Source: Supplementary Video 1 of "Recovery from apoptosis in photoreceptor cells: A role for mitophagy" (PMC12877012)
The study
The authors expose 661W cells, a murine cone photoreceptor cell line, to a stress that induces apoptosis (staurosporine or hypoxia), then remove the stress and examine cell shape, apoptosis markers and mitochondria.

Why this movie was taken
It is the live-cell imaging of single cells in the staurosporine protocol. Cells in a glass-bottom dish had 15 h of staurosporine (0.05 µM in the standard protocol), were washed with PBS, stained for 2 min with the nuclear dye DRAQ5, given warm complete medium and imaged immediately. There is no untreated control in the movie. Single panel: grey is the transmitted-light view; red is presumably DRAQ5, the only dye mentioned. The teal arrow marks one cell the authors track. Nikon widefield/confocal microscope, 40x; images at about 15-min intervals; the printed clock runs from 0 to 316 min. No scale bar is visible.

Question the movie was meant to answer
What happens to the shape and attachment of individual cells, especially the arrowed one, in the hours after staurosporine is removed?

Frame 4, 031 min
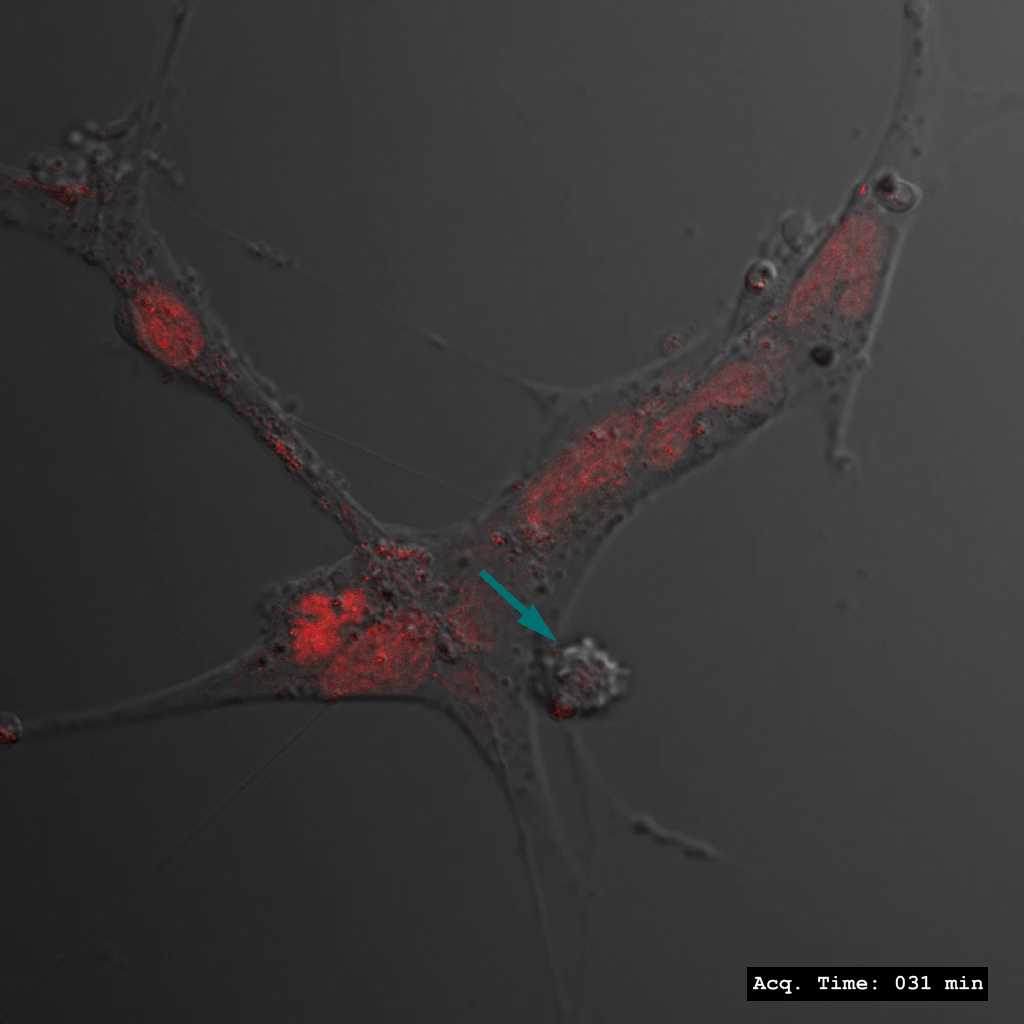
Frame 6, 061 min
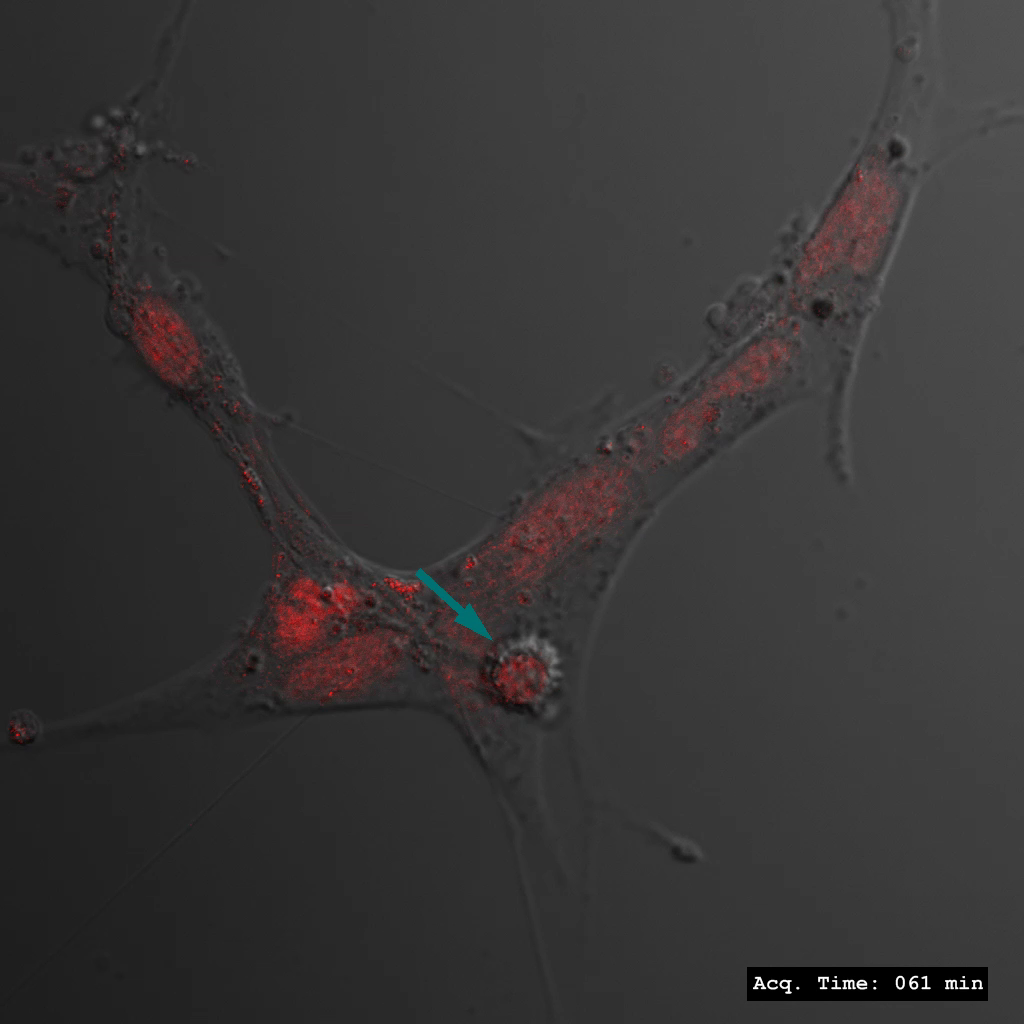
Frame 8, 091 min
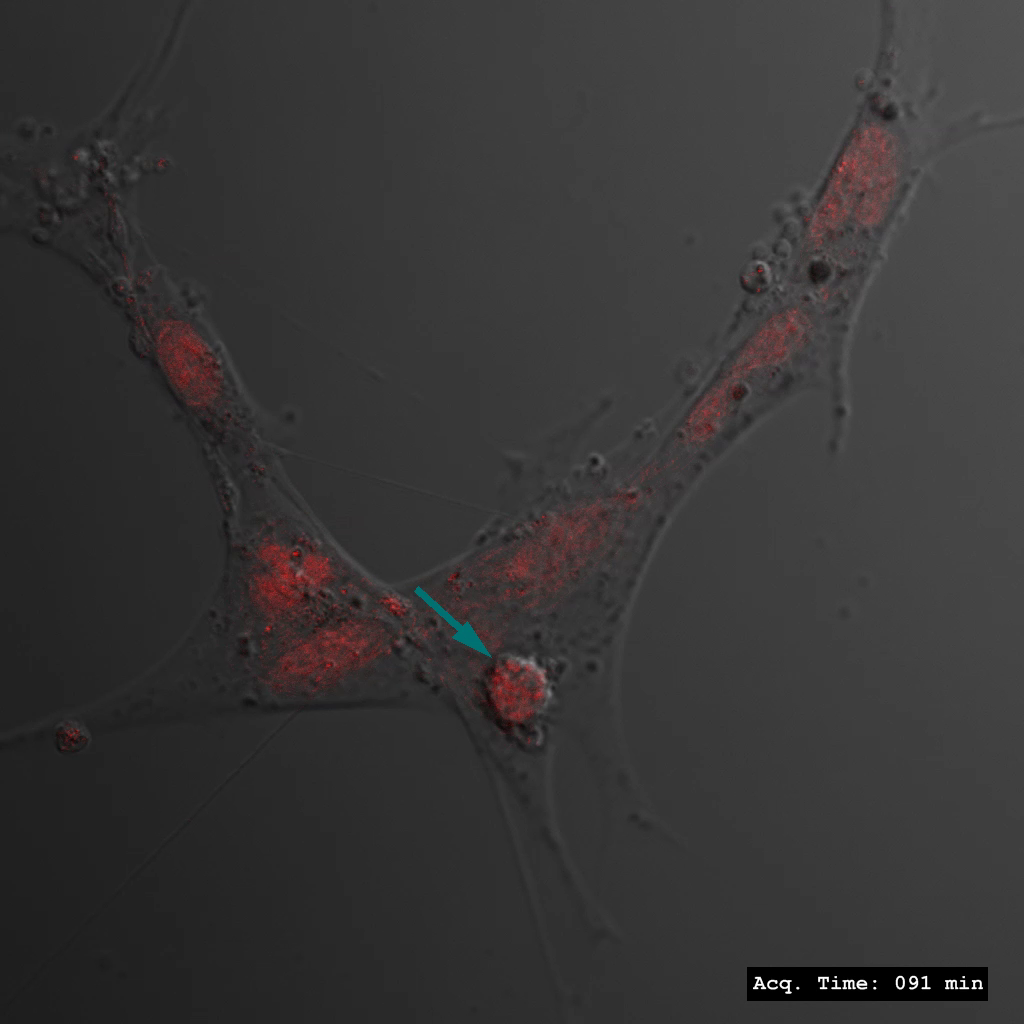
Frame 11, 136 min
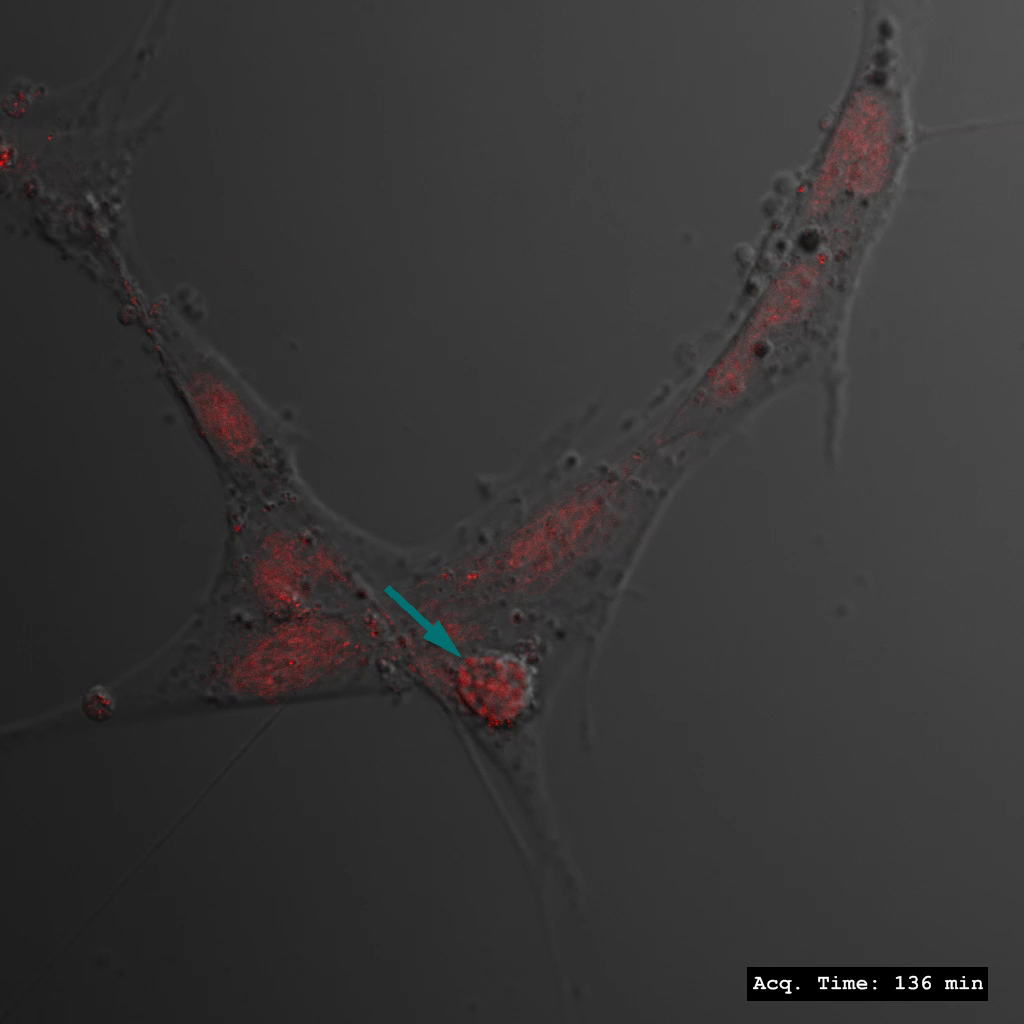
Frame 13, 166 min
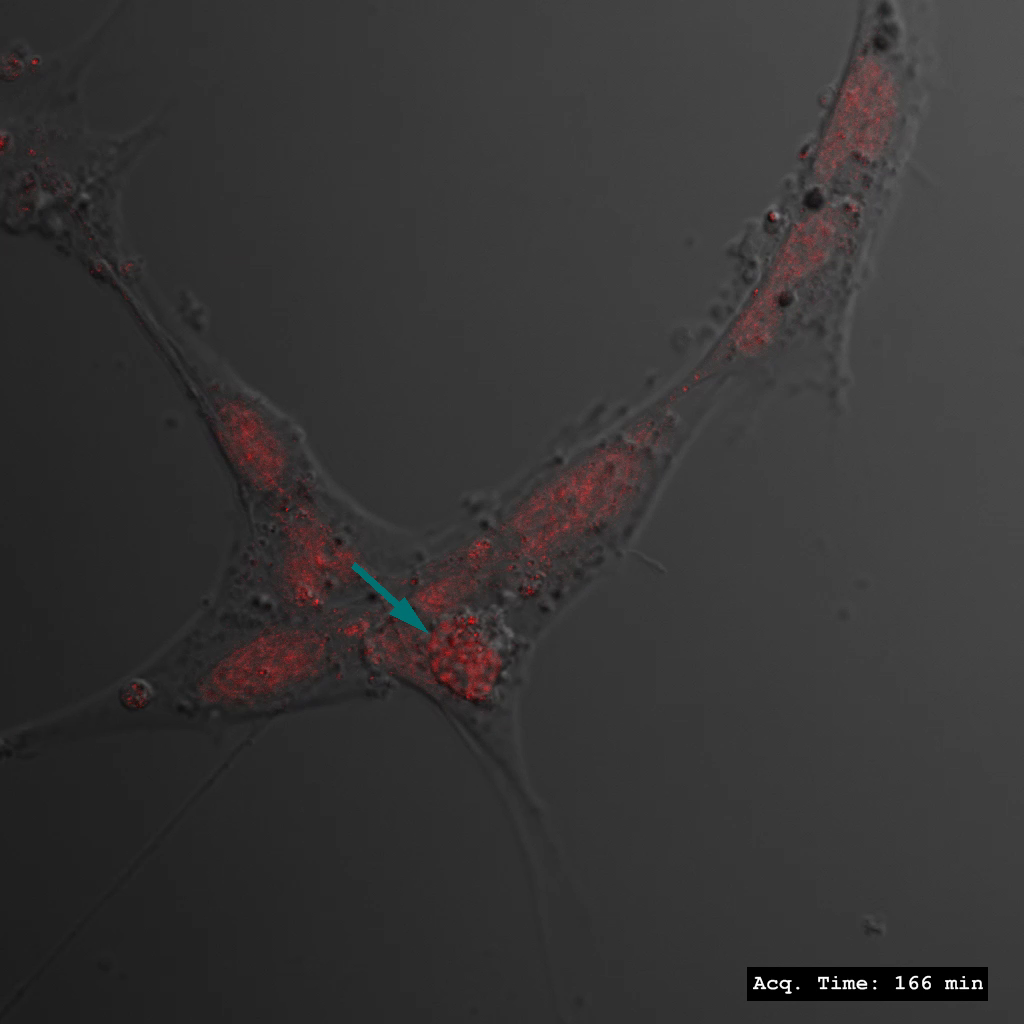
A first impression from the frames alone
A round dye-bearing body approaches the cell body along a thin process. Seen: a small round body with dye appears at the field edge on or beside the process in frames 4-5. It lies progressively closer to the lower neighbour's nucleus through frames 8-14, and sits at the cell margin by about frames 15-16. The cluster shifts the opposite way in the field, so stage drift alone would not close the gap. The process still reaches the field edge as the body moves in. Inference: a shed, dye-containing fragment may be retrieved along a process during recovery. Alternatives are surface debris dragged by retrograde membrane flow, a swelling within a shortening process, or the cell body moving toward a fixed object. The notes do not mention this body.

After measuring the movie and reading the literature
Dye-bearing fragment moves in along one cell's arm
After the death-inducing drug is washed out, a round dye-bearing fragment and later a second clump move in along one cell's thin arm to beside its nucleus, but a clump on another arm is left behind, and neither of the first two is seen to be absorbed.

What cannot be tested comes first. The movie has no membrane, actin or annexin label, no depth and no untreated control, so the cause of what follows, its link to recovery and its end are open.

When staurosporine is washed off, the lower neighbour of the arrowed cell has a thin process running off the left edge. At frame 3 a round body with dye inside slides into view on it. By frame 17 it lies against the nucleus.

The first reader's observation holds. Glass specks shift at most 5 px in x. In glass coordinates the body moves from x=13 to x=191 while the nucleus moves from x=371 to x=162. Their gap falls from 361 px to about 60 px, then rises to 75. The approach is shared: from frames 4 to 17 the body gives 47% of the closure and the cell's advance 53%. The body also steps back at frames 10, 14 and 15, the last two with the cell.

A second, granular clump enters the same process at frame 13 and closes from 265 to 70 px. So 2 of 2 bodies on this process come in. It is not a rule for the field: a clump on the upper-left process falls behind its nucleus, the gap widening from 86 to 140 px (approximate track).

The first body overhangs the lower edge of the process in frames 7-10 and lies at the upper edge by frames 11-15, without any swelling and with the process continuing behind it. That favours attachment to the outside, though in frames 4-6 it is in line with the process. It keeps its size and dye over frames 5-15 and is still a rimmed disc at the end. Fusion is not seen; engulfment is undecided.

The likeliest explanation is a shed fragment stuck to this process and carried inward as the cell advances. Apoptotic origin and the motor are inferred. Actin flow is known to carry particles on cell surfaces, but without a scale bar the speed (0.7-1 px/min) cannot be compared.

The source paper describes the arrowed cell's change of shape. Its Fig. 2A shows loose beads gone by 150 min, unremarked; the supplement text adds nothing. The nearest known result is a HeLa cell whose apoptotic bodies fuse back after staurosporine removal. Staurosporine alone gives 661W cells processes. What is left is one cell showing the approach along a process without the end: a modest new case of a known kind. A surface dye, annexin V, confocal depth and faster frames would decide it.

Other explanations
Stationary object, only the cell moves: refuted as the whole account. The body moves 178 px right on glass that shifts at most 5 px in x; but about half the closure is cell advance.
Swelling or cargo inside a shortening process: about 0.12. Against: overhang of one edge then the other, and the process neither swells nor ends there. For: in line with the process in f4-6.
Freely drifting debris: about 0.05. Against: 20 frames of contact, reversal with the cell at f13-15, a second clump on the same path. Loose debris does exist (new red speck in f23).
Ordinary surface traffic unrelated to recovery: about as likely as a recovery-specific process, since there is no untreated control.
Engulfment after f16: about 0.3, undecided; a rim and overlap with the nucleus are seen, but 'on top' and 'inside' cannot be separated.
Fusion with the cell: not seen by 316 min.

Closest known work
PMC6170572 (passages read): nearest. HeLa cells after staurosporine washout; two apoptotic bodies 'fused to a cell body during recovery' (its Fig. 1e); coalescence also cited for H446 cells. Same: washout, live DIC, fragments rejoining a cell. Left as new: 661W cells, the approach along a process over hours, and no fusion seen.
PMC2518865 (passages read): virus particles on the outside of filopodia and retraction fibres carried to the cell body with actin flow, 2.2 um/min. Same geometry; far smaller cargo, motor tested.
PMC5299216 (passages read): surface beads carried rearward on fibroblasts at 46.6 nm/s, matching actin.
PMC2535565 (passages read): lamellum flow 0.05-2.5 um/min.
PMC10329692 (passages read): neuronal lines recover from blebbing; passages seen do not describe fragments drawn in.
PMC3485219 (passages read): smooth-muscle cells ingest apoptotic-like red cells.
PMC4684327 (passages read): staurosporine itself induces processes in 661W.
PMC4490561 (abstract opening only): apoptotic 'beads on a string'; not opened.

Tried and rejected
Other surface bodies as further cases: the upper-left clump went against it (gap widened). The upper-right bleb track matched poorly (down to 0.36) and is not counted. Upper-right blebs stay as a growing cluster on their cell's flank, and beads on the lower-right process are lost as it withdraws; not measured.
Rolling: the dye's offset from the disc centre turns, but from f8 on it is mostly 0.8-4 px, too small to trust.
Fading or shrinking as a sign of digestion: none in f5-15; after f16 nuclear red behind the body spoils it.
Automatic process edges: noisy, so the edge crossing rests on images.
Granule flow inside the process: not followed reliably.
Speck track from (859,127) locked onto a cell and was dropped; the speck from (692,227) agrees until its match falls to 0.68 in f23.

